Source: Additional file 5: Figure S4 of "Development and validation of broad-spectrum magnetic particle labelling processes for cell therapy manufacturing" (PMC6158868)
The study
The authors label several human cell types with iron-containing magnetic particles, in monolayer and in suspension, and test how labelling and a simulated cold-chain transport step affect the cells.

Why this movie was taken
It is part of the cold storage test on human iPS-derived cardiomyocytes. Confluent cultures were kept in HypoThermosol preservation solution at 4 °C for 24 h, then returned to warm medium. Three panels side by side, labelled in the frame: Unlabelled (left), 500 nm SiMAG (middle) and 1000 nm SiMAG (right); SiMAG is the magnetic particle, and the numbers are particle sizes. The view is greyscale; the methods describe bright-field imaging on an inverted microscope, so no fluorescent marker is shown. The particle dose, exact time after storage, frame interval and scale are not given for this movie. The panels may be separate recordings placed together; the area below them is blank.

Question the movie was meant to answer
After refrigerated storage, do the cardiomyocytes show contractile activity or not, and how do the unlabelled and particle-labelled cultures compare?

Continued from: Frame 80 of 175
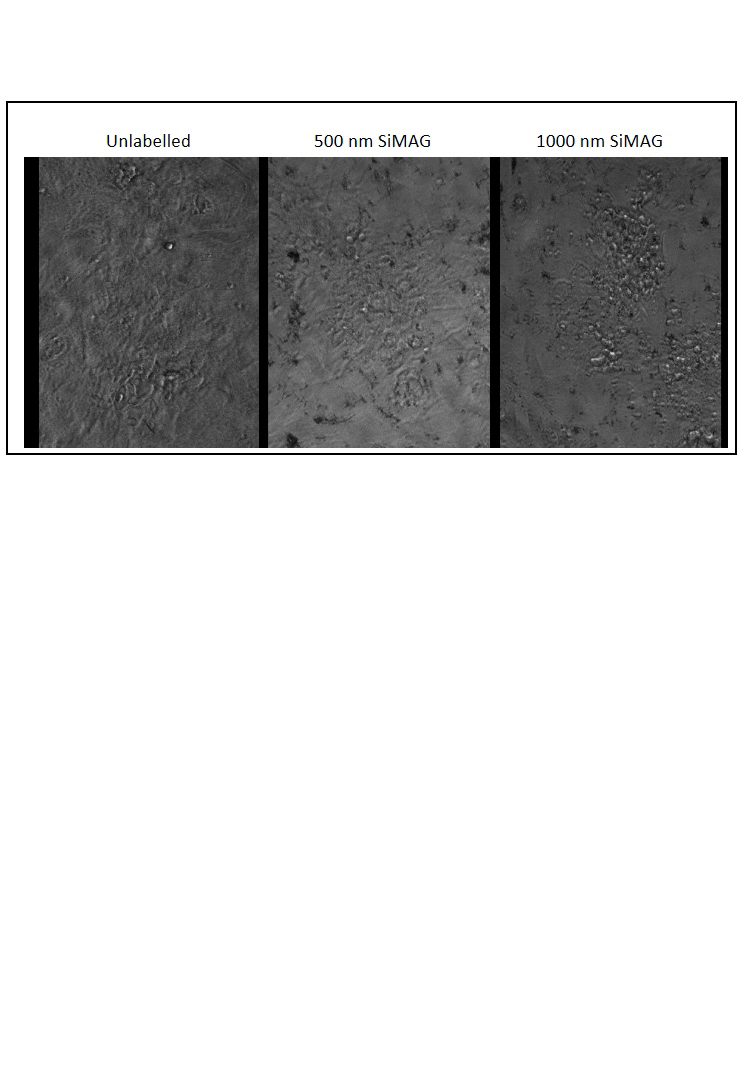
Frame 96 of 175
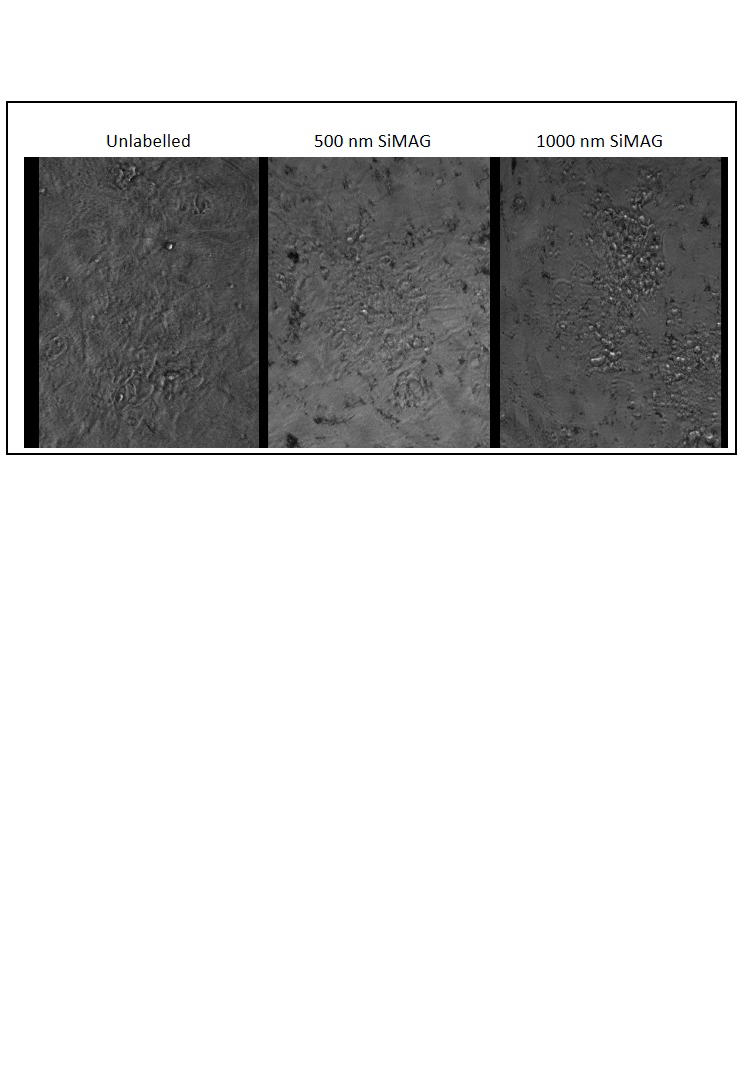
The cardiomyocyte mass in the 500 nm culture completes the contraction that began at frame 80. It is almost fully shortened from frame 82 to about frame 87, starts back at frame 88 and is at rest by frame 90, staying there through frame 96. The inward movement and its reversal repeat the pattern of its earlier beat closely, which fits the same calcium-driven shortening followed by clearance through SERCA and Na⁺/Ca²⁺ exchange. The softer outlines at frame 96 are therefore the resting state, not a new event.

The unlabelled sheet stays in its resting arrangement, with cytosolic calcium presumably low. The 1000 nm clumps are also at rest after their second beat. Nothing in either field suggests loss of activity, because each pause is still within the interval seen between its earlier beats.

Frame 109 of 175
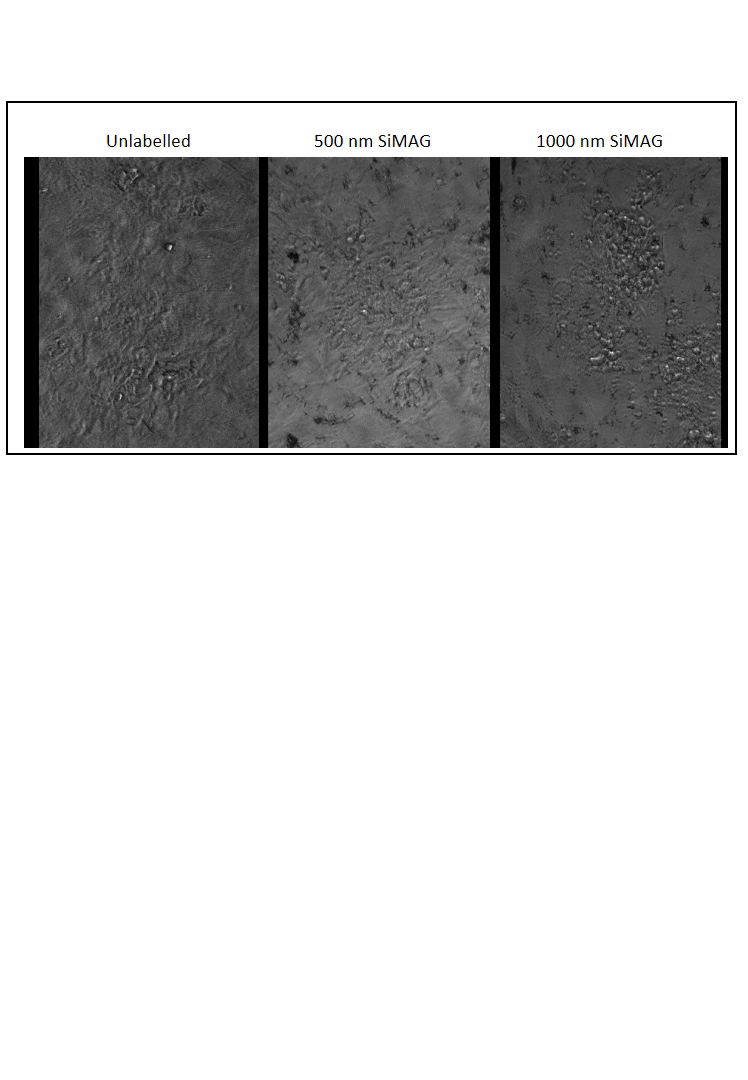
Two cultures contract in this interval. The 1000 nm clumps begin to move at frame 105, have made most of their movement by frame 107 and are nearly fully shortened at frame 109, with cells of the upper clump drawn inward and the lower clumps moving in the same update. This is their third beat, about 43 frames after the second, so their rhythm is fairly steady.

The unlabelled sheet begins its third contraction at frame 107 and has made about nine tenths of its movement by frame 109, again drawing in towards the same centres. Its gaps are now about 40 and 49 frames, a moderate irregularity that ordinary variation in pacemaker timing could produce. In both fields the likely drive is spontaneous depolarisation, calcium release and sarcomere shortening.

The 500 nm mass remains at rest.

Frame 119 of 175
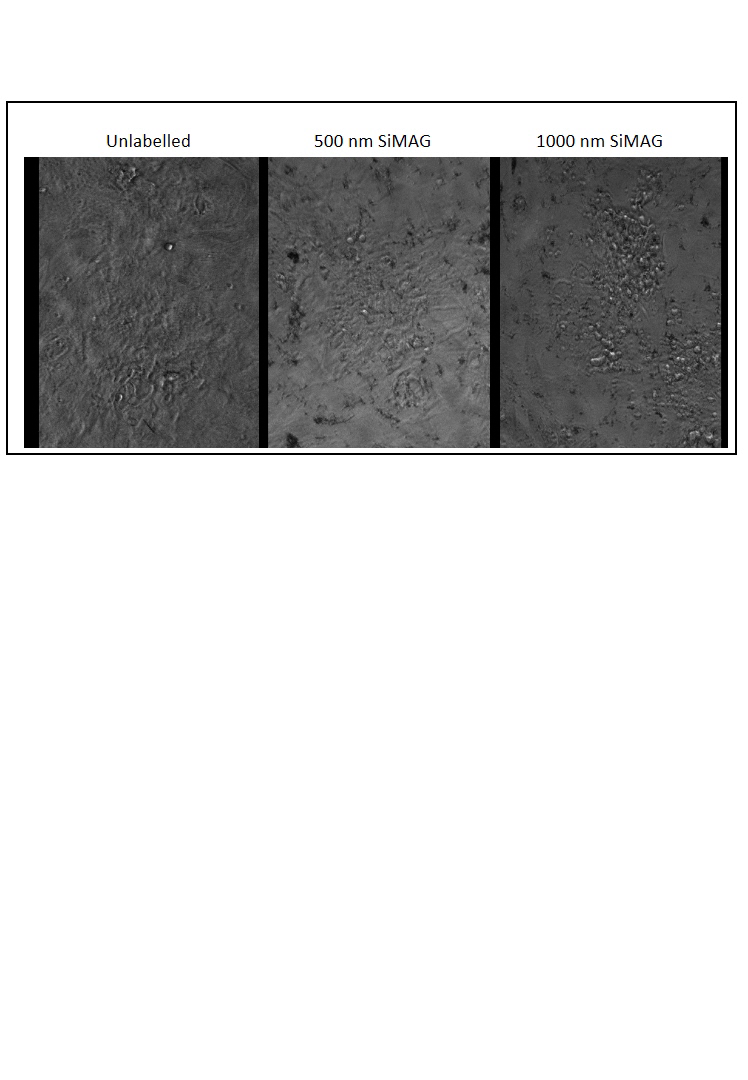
The 1000 nm culture completes its third beat. Its clumps are fully shortened at about frame 111, partly released at frame 113 and nearly back at frame 115; by frame 117 they are at rest. The tighter, less distinct arrangement of the rounded cells at frame 119 is therefore the relaxed state. Three full cycles with the same geometry and a steady return leave little room for a passive or optical cause.

The unlabelled sheet stays fully shortened from frame 111 to about frame 114, begins to release at frame 115 and still keeps about a third of its movement at frame 119. Its contraction lasts a little longer than that of the clumps, perhaps because a larger connected sheet releases more slowly, although the difference is only one or two image updates. Calcium clearance by SERCA and Na⁺/Ca²⁺ exchange would underlie both returns.

The 500 nm mass stays at rest.

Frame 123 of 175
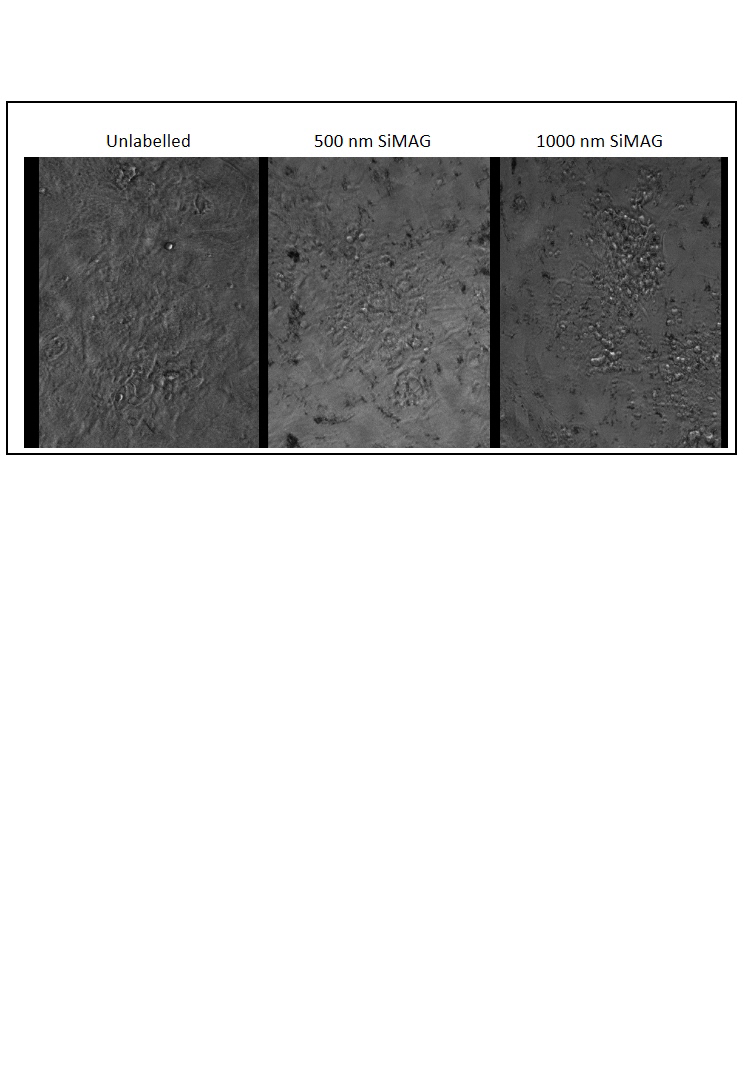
The 500 nm cardiomyocyte mass contracts again. Movement starts at frame 121 and reaches most of its range by frame 123, with cells drawn towards the middle, the rounded central outlines becoming more distinct and the SiMAG patches carried inward. This onset follows those near frames 38 and 80 by about 42 and 41 frames, so the mass beats with a nearly constant interval. Pacemaking of that regularity, in tissue that carries particles, suggests that spontaneous depolarisation and calcium release are not grossly disturbed.

The unlabelled sheet loses the last of its shortening by about frame 121 and then rests, as the remaining calcium is cleared and attachments take up the strain. The 1000 nm clumps are at rest after their third beat.

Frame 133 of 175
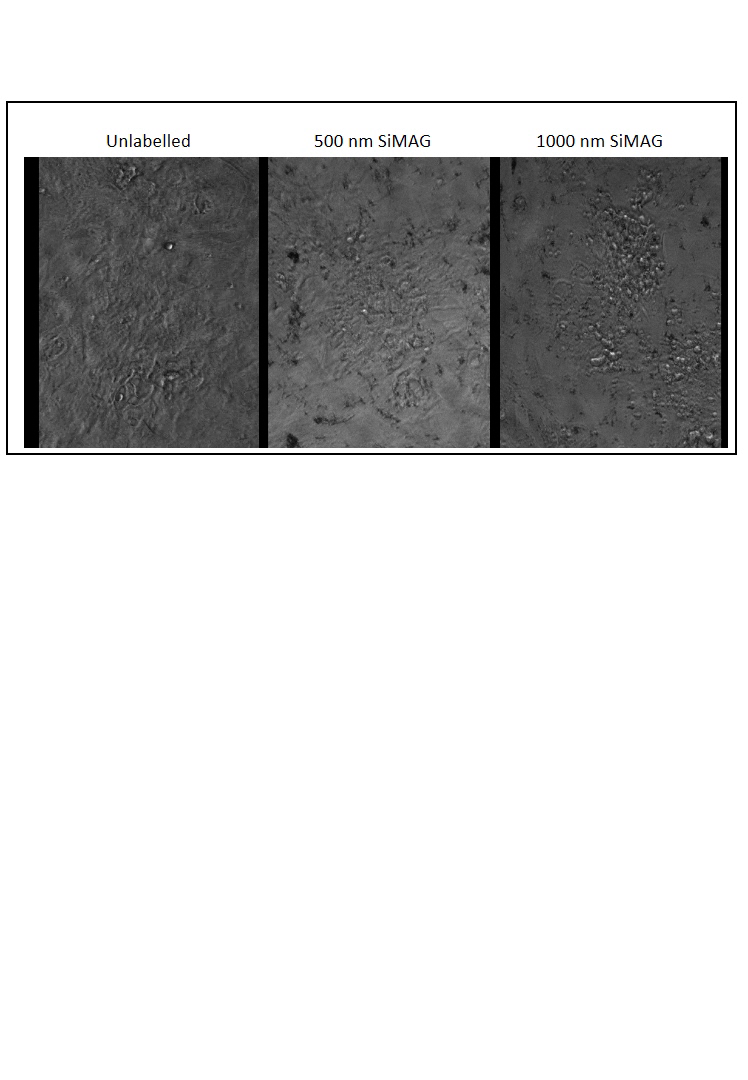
The cardiomyocyte mass in the 500 nm culture completes this contraction. It is fully shortened from frame 125 to 128, begins to release at frame 129, and is at rest by frame 133, when its central outlines have softened and the refractile point stands out. The SiMAG patches and rosette-like cluster return outward with the cells. The order, distinct while shortened and soft while relaxed, is the same as in every earlier beat, and SERCA and Na⁺/Ca²⁺ exchange would again be clearing calcium.

The unlabelled sheet is at rest, but from frame 129 its recording returns to the movie's opening image and holds still as it did then. Whatever follows there is a replay, so only three unlabelled beats were actually recorded. The 1000 nm clumps are at rest.

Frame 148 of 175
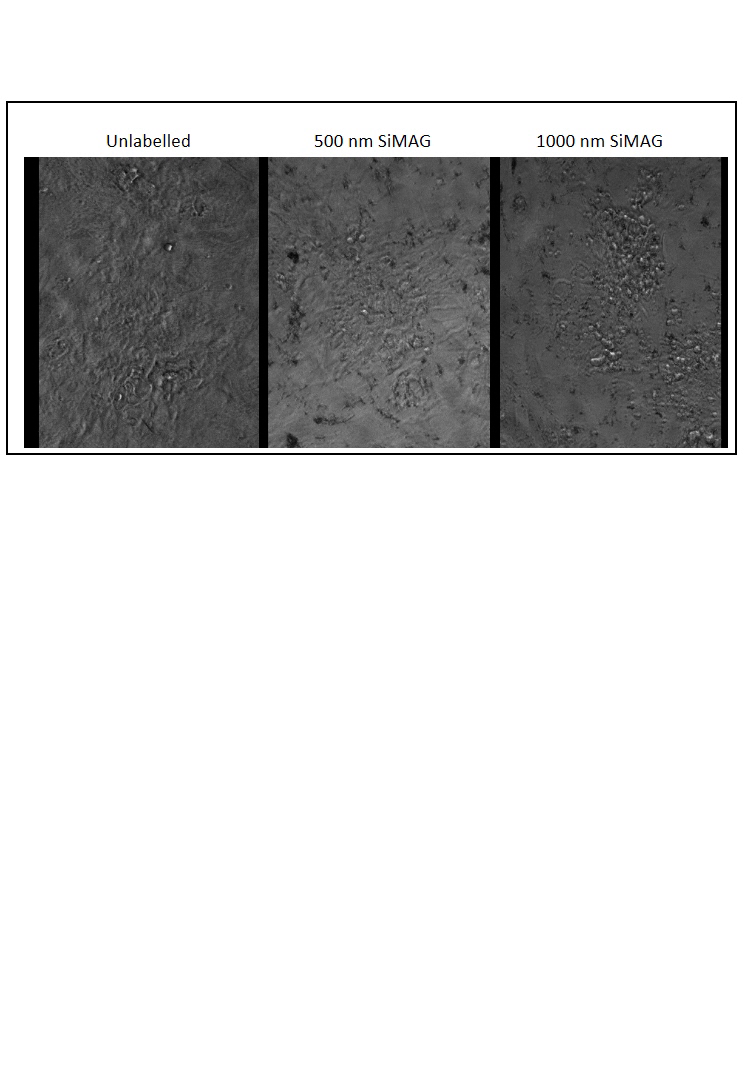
The unlabelled sheet shows a contraction from frame 146 that is nearly complete at frame 148, but it is its first beat shown again. The images match those from frame 18 onward, one recording length earlier, so it adds no fourth beat and no new interval. The real unlabelled onsets remain those near frames 18, 58 and 107. What the replay does show again is the joint inward movement of distant parts of the sheet, consistent with gap-junction coupling and with mechanical pulling.

The 500 nm mass rests throughout, about 27 frames after the onset of its last contraction, within its usual interval of 41-42 frames. The 1000 nm clumps also rest. Their last onset was near frame 105, and at the 43-44 frame spacing seen so far a pause of this length is expected. In both, low cytosolic calcium with slow drift back to threshold is the probable state.

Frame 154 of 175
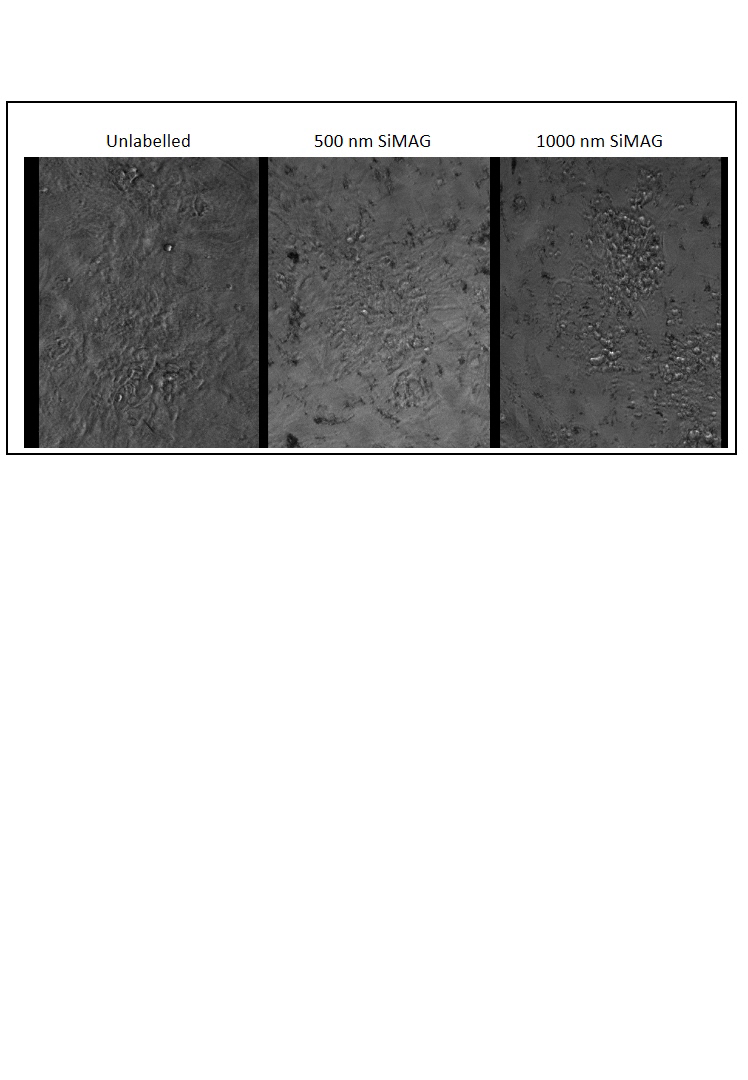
The 1000 nm culture begins its fourth contraction. Its clumps start to move at frame 151 and have made about three quarters of their movement by frame 153, with the rounded cells of the upper clump drawn inward and the lower clumps moving at the same time. The onset follows the third by about 46 frames; the earlier gaps were about 44 and 43, so the rhythm is steady and only slightly slower. The cells carrying or neighbouring 1000 nm particles therefore keep the whole chain of pacemaking, calcium release, shortening and relaxation, although the movement covers less of this field than in the other two, perhaps only because the cells here sit in clumps.

The replayed beat in the unlabelled sheet is still held near full shortening at frame 154 and adds nothing new. The 500 nm mass is at rest.

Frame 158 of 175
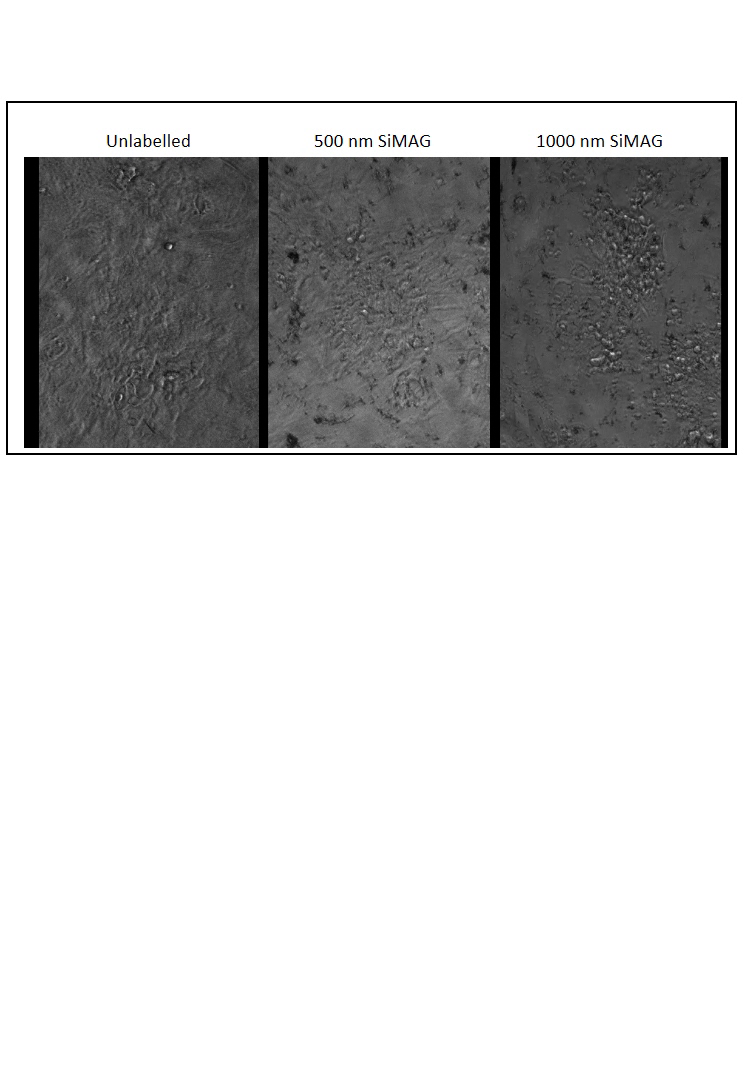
The 1000 nm culture reaches full contraction at frames 155-156, its cells drawn in as in the three earlier beats. At frame 157 they appear back at rest in one step, because that recording starts again from its opening image, so the relaxation of this beat was not recorded. The earlier beats showed complete relaxation over about three image updates, and nothing suggests that the cells failed to relax here.

The unlabelled sheet relaxes through frame 156 and is almost back at rest at frame 158, repeating the end of its first beat. In other iPS-cardiomyocyte sheets, relaxation has a fast and a slow phase (PMC7511828), which fits the quick fall and small later tail in the first showing.

The 500 nm mass stays at rest with its SiMAG patches in place, about 37 frames after its last onset and so close to its next expected beat.

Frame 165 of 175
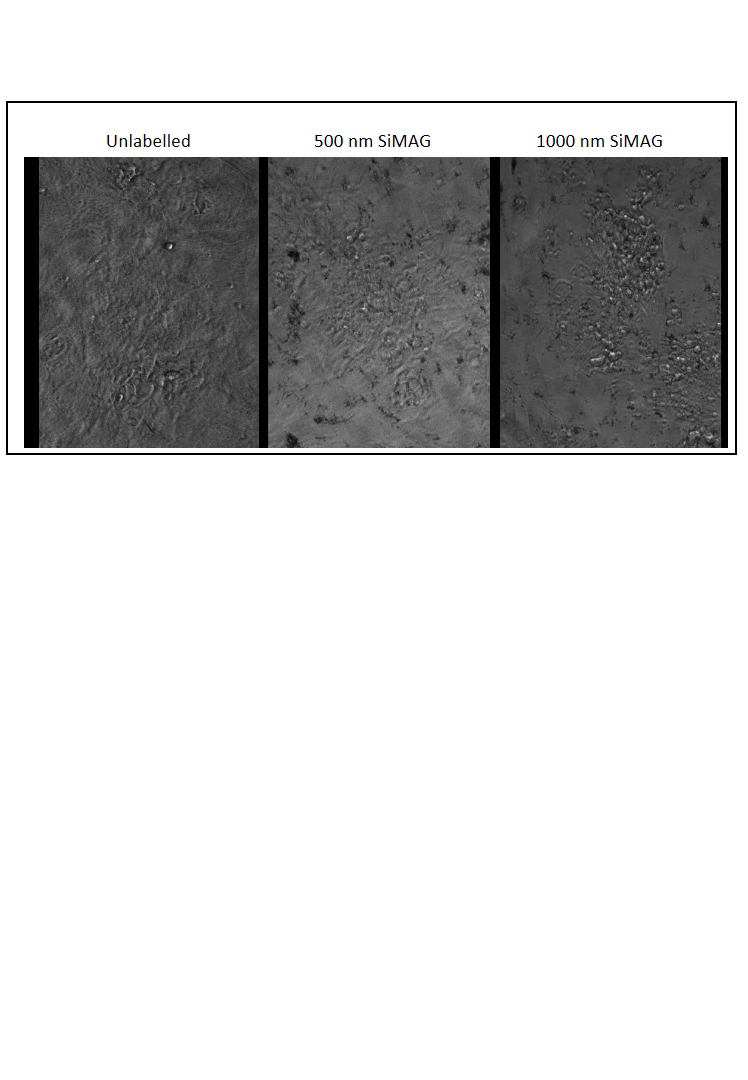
The cardiomyocyte mass in the 500 nm culture contracts again. Movement begins at frame 161, reaches four fifths of its range by frame 163 and is nearly complete at frame 165. Cells around the centre are drawn inward, the rounded outlines become distinct, and the SiMAG patches and rosette-like cluster travel with the tissue. The gap from the previous onset, near frame 121, is about 40 frames, so the intervals are now about 42, 41 and 40. That constancy fits a stable pacemaker site in the mass, or one just beyond the field, whose action potentials reach all of it and release calcium to the sarcomeres.

The unlabelled sheet and the 1000 nm clumps are both at rest, in replayed portions of their recordings, so they offer no new comparison.

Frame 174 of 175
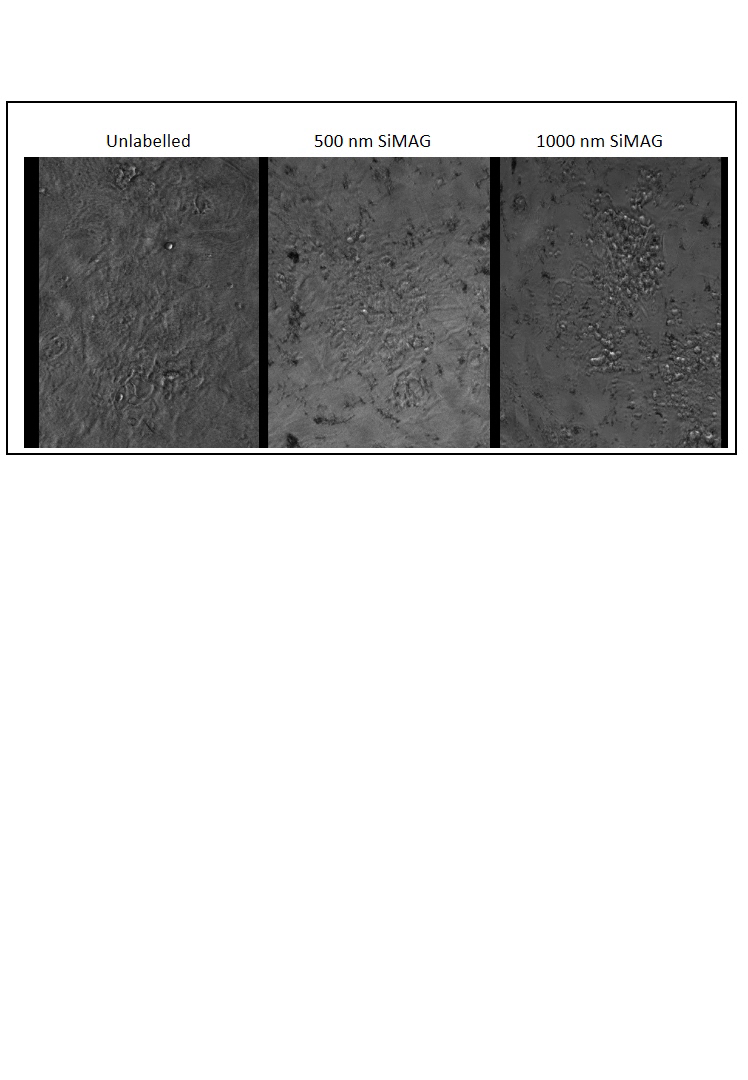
The cardiomyocyte mass in the 500 nm culture relaxes, completing its fourth fully recorded beat. It stays fully shortened to frame 168, has begun to release by frame 169, is two thirds back at frame 171 and is at rest by frame 173. The central outlines soften, the refractile point beside them stands out, and the SiMAG patches move back outward with the cells, as expected when SERCA and Na⁺/Ca²⁺ exchange clear calcium, myosin releases and elastic attachments restore the mass. Its beats have now begun near frames 38, 80, 121 and 161.

The unlabelled sheet rests. The 1000 nm clumps rest too until frame 174, when a small inward shift begins, which is their first beat shown again. The genuine beats already seen show that all three cultures contract after cold storage. The larger movement in the unlabelled and 500 nm fields cannot be put down to particle size, because each condition is one field with different cell density.

